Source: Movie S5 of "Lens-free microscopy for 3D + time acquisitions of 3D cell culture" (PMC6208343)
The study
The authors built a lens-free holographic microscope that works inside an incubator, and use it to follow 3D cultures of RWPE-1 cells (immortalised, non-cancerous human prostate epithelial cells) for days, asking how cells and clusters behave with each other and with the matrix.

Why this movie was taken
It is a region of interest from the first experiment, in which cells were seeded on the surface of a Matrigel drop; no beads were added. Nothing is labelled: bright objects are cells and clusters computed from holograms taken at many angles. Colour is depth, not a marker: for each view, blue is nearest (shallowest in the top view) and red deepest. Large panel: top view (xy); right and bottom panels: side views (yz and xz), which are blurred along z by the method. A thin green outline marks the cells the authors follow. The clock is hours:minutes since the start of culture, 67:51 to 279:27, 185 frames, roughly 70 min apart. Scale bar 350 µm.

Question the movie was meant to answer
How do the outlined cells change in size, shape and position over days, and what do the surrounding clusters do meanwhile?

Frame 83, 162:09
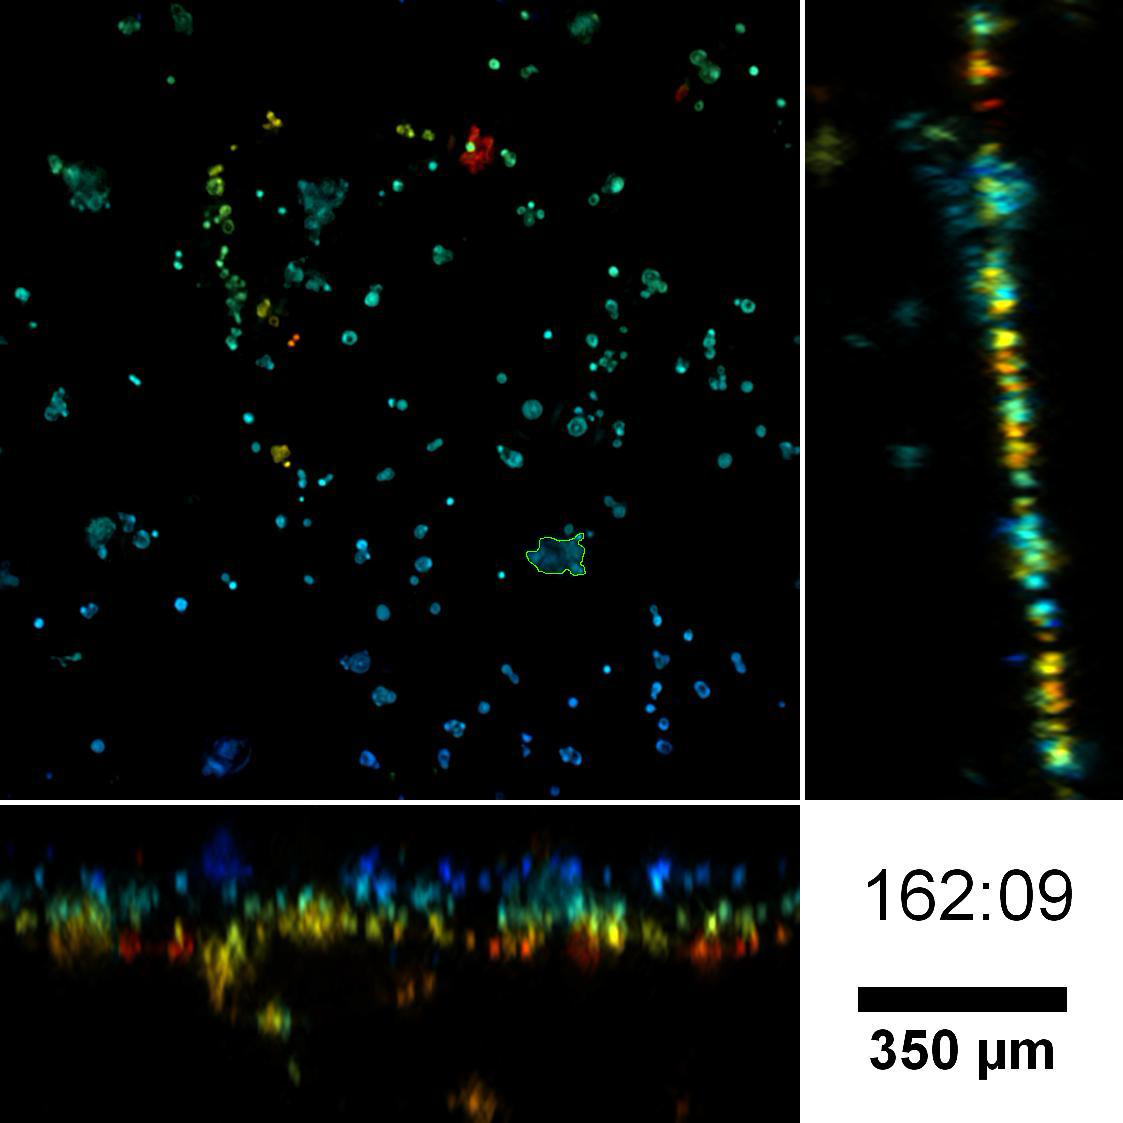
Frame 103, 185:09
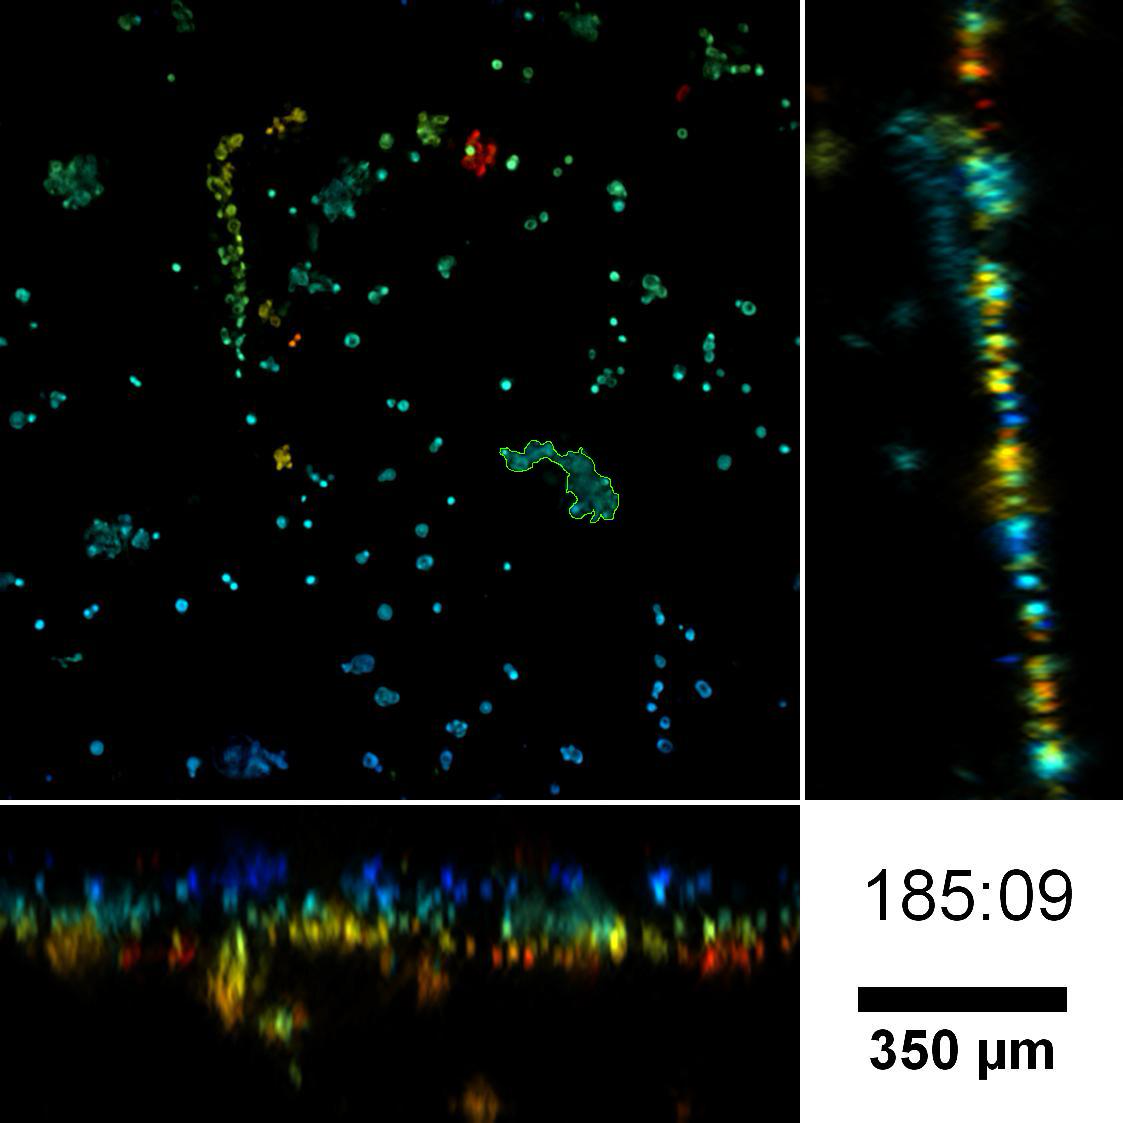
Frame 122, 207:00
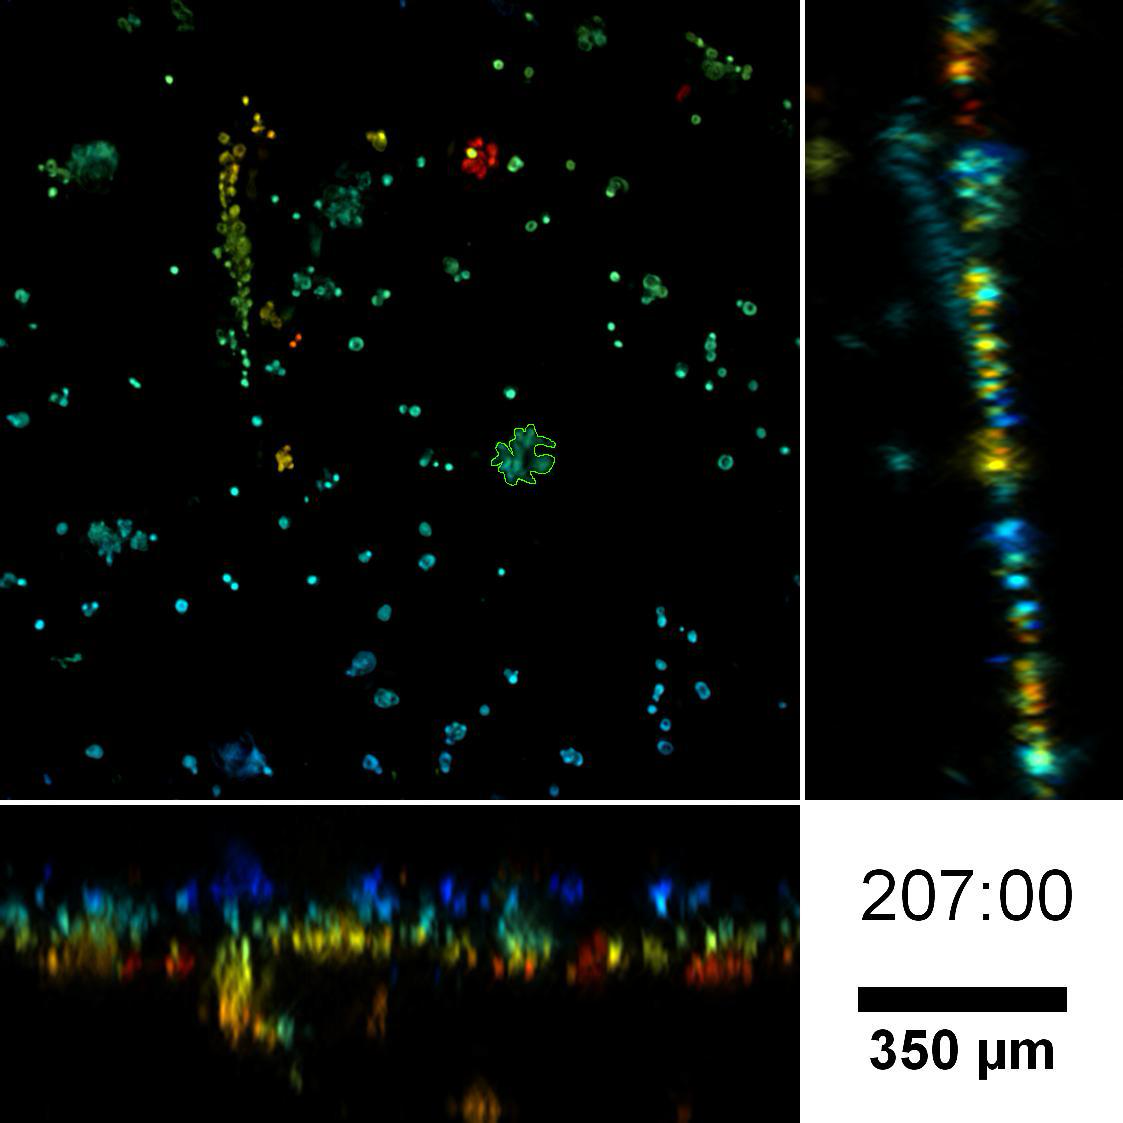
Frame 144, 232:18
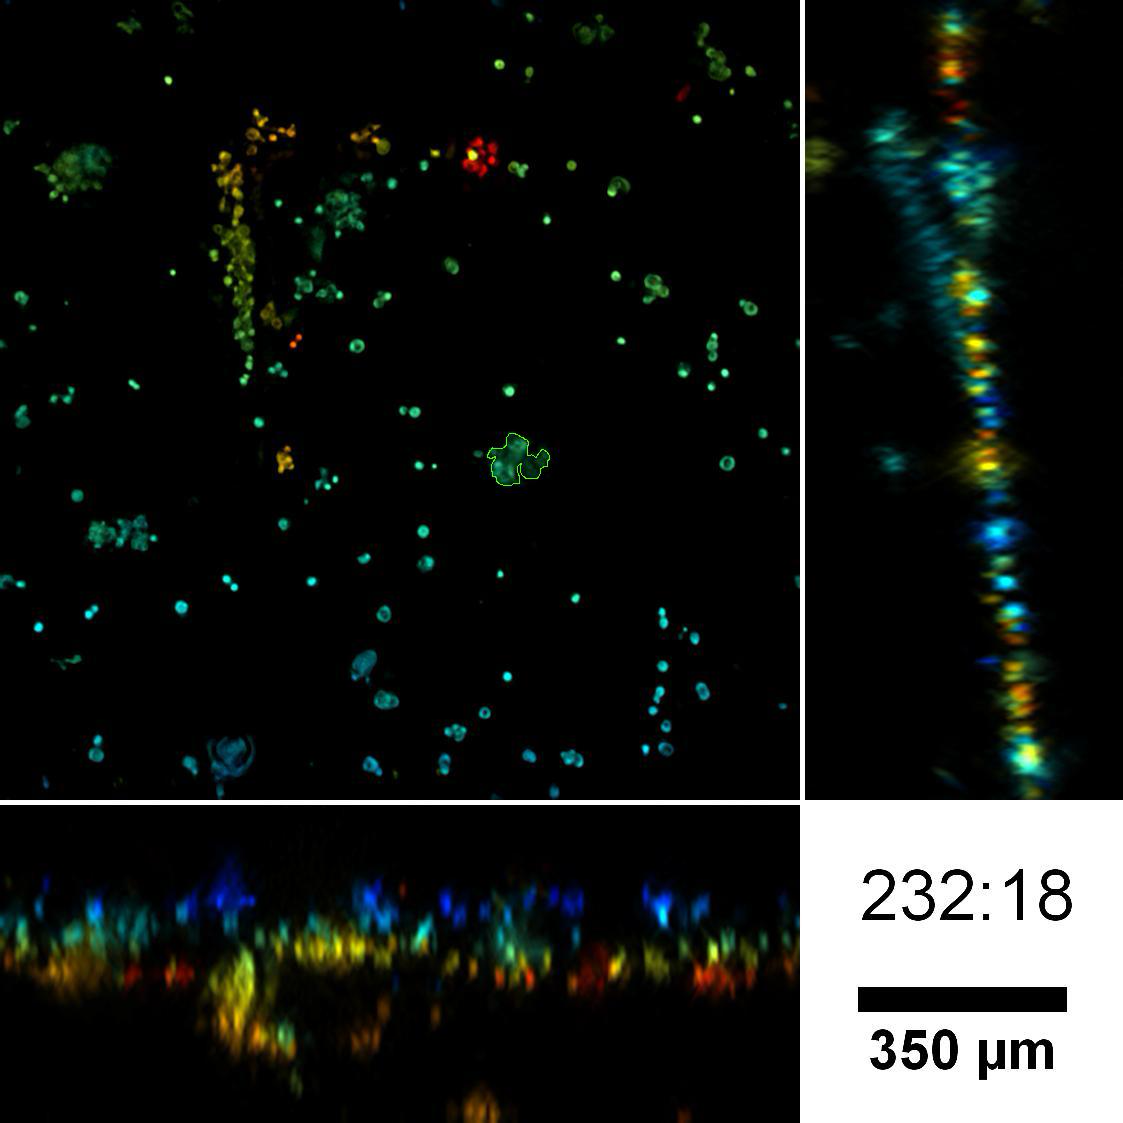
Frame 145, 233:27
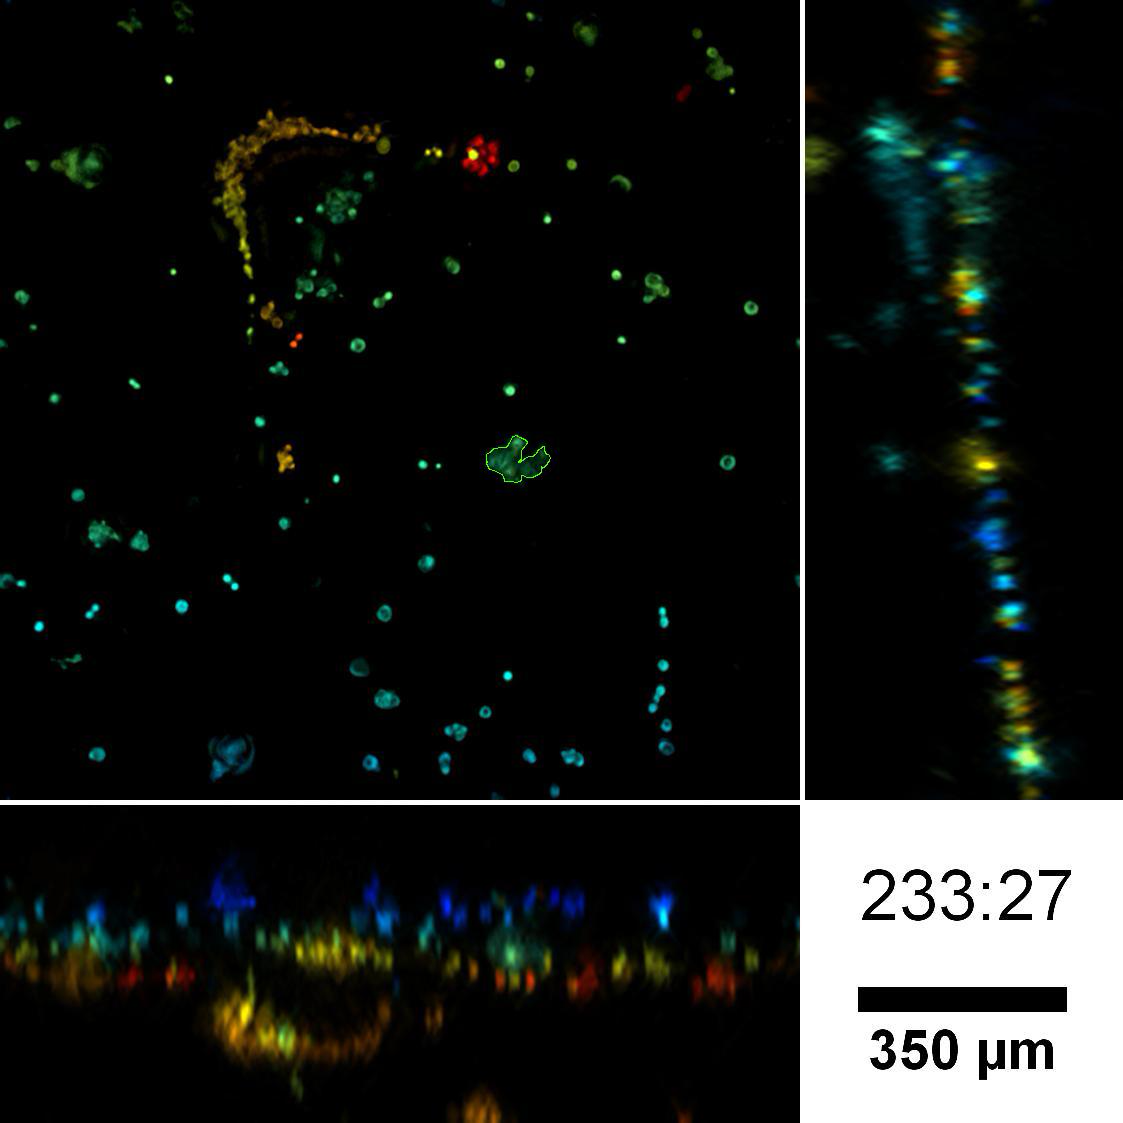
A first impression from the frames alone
A travelling cluster pulls non-touching spheres inward, then releases them with incomplete recovery. Seen and tracked in the notes: otherwise still spheres move 25-45 µm toward the mass, graded with distance, then return only about 40-80% by 207:00. Spheres on the side being left peak earlier than those on the side approached. Known: contractile cells can strain compliant matrices. Inference: non-recruited cells act as natural strain markers and show both elastic recoil and lasting remodelling by one epithelial group. The staggered peaks suggest a strain field that travels with the cluster.

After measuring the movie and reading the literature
Cell mass tugs its gel, then lets go
A roaming mass of prostate epithelial cells pulls untouched neighbours toward itself through the gel and then lets go, as the authors already reported; in this one movie neighbours on the side being left peak about 7 hours before those on the side approached, and 15 of 18 had not fully returned when the authors' text says they had, for a reason that the movie cannot settle.

First, what failed or could not be tested. A source placed on the moving mass fits worse (R2 0.52) than a fixed centre free to sit anywhere (0.69), also after dropping the largest movers, so the travelling field rests on peak timing alone. Persistent traction from the mass's new position predicts the leftover displacement poorly (R2 0.08), against 0.74 for a fixed share of each object's own peak. No force-free reference exists, so permanent set and slow return cannot be separated.

What is seen, in one movie: between about 175 and 207 h the outlined mass swells, moves up and left, splits briefly and compacts. From frame 95 to 107, 24 of 24 tracked neighbours within 390 µm move inward, median 8.1 µm and at most 41 µm. Random centres give a 95th percentile of 1.5 µm and a quiet window gives none. At frame 113 motion falls with distance (rho -0.78). The quoted 25-45 µm fits 2 of 18 clean movers; the rest peak at 3.5-17 µm.

The source paper reports this pull and release, with tracks and speeds in Fig. 3i-m. Fig. 2 adds no displacements but marks a medium change at 234 h, so I do not use later recovery.

Two details differ from its text. The authors say that clusters returned to their initial positions. Of 18 objects chosen by one rule, 15 had returned less than 90% by frames 122-124 (median 71%), and 12 of 18 by frames 140-144 (median 73%). Most western ones plateau, while three eastern ones pass their baseline. Two north-west objects that never return carry on an older creep. The authors also call the force isotropic. Six of seven trailing-side objects peak at frames 106-107, and nine of eleven leading-side objects at 113-114, about 7 h later (rho 0.84). A looser selection gave only p = 0.07, and neighbours are not independent. Fig. 3m hints at the same order. Grip and release at successive ends of an elongated mass would give this too.

The pull recurs in this movie at frames 36-50: 32 of 32 neighbours inward, median 8.6 µm, with partial return. I did not find that episode described for this region. Of three other movies opened, only S9 was informative: beads pulled without general return.

The nearest other paper that I opened, PMC4499882, shows epithelial cohorts gripping and releasing collagen. The phenomenon is real and already reported; what is left is a modest correction about return and timing, cause untested.

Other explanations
1) Persistent traction from the mass at its new place, no gel change. For: three eastern objects overshoot outward. Against: poor left-out prediction. About 30% as the main cause of the residual.
2) Slow viscoelastic return. For: the north-east sphere goes from 0.51 to 0.67 by f142 and on to about 7 µm by f182. Against: most western objects do not change from f124 to f142; and the later part is confounded by the medium change at 234 h (f145; Fig. 2e). About 30%.
3) Grip and release at successive poles of an elongated mass instead of a travelling field. For: shape, split at f116, better fixed-centre fit. About 45% as the cause of the stagger.
4) Background creep. For: two north-west objects (return 0.08 and -0.09 at f142) continue an earlier trend. Explains those, not the convergence.
5) Global drift or reconstruction artefact. Against: random centres, quiet window, reversal. Under 3%.
6) Active migration of neighbours. Against: graded, simultaneous, reversing motion. Under 5%.

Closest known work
Nearest: PMC6208343, the source (passages and figures opened): same event, pull, release, tracks, speeds. Left as new: the return is incomplete in 15 of 18 objects, and peak timing differs by side.
PMC4499882 (passages opened): epithelial cohorts in 3D collagen pull beads and repeatedly release or relax their grip; differs in matrix, shape and range (up to 150 µm).
PMC6414652 (passages opened): single cells stretch fibres, adhesions fail, matrix recoils; different scale.
PMC12714399 (passages opened): bead-based deformation rates around epithelial clusters in collagen; no recovery measured in the passages read.
PMC5635002, PMC6472805 (abstracts only): irreversible remodelling of collagen or fibrin by cell forces.
PMC7854660 (listing only).

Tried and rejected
My first reading, that persistent traction explains the residual, came out against in left-out prediction and is withdrawn. The moving-source fit as evidence for a travelling field is withdrawn: a free fixed centre fits better. Free centres per time window did not follow the mass, and incremental convergence points had wide errors. S3 and S4 tracking failed. Cannot be run here: cell lysis or myosin inhibition for a force-free reference, embedded beads in this experiment, faster sampling. Recovery after 234 h is not used because of the medium change.

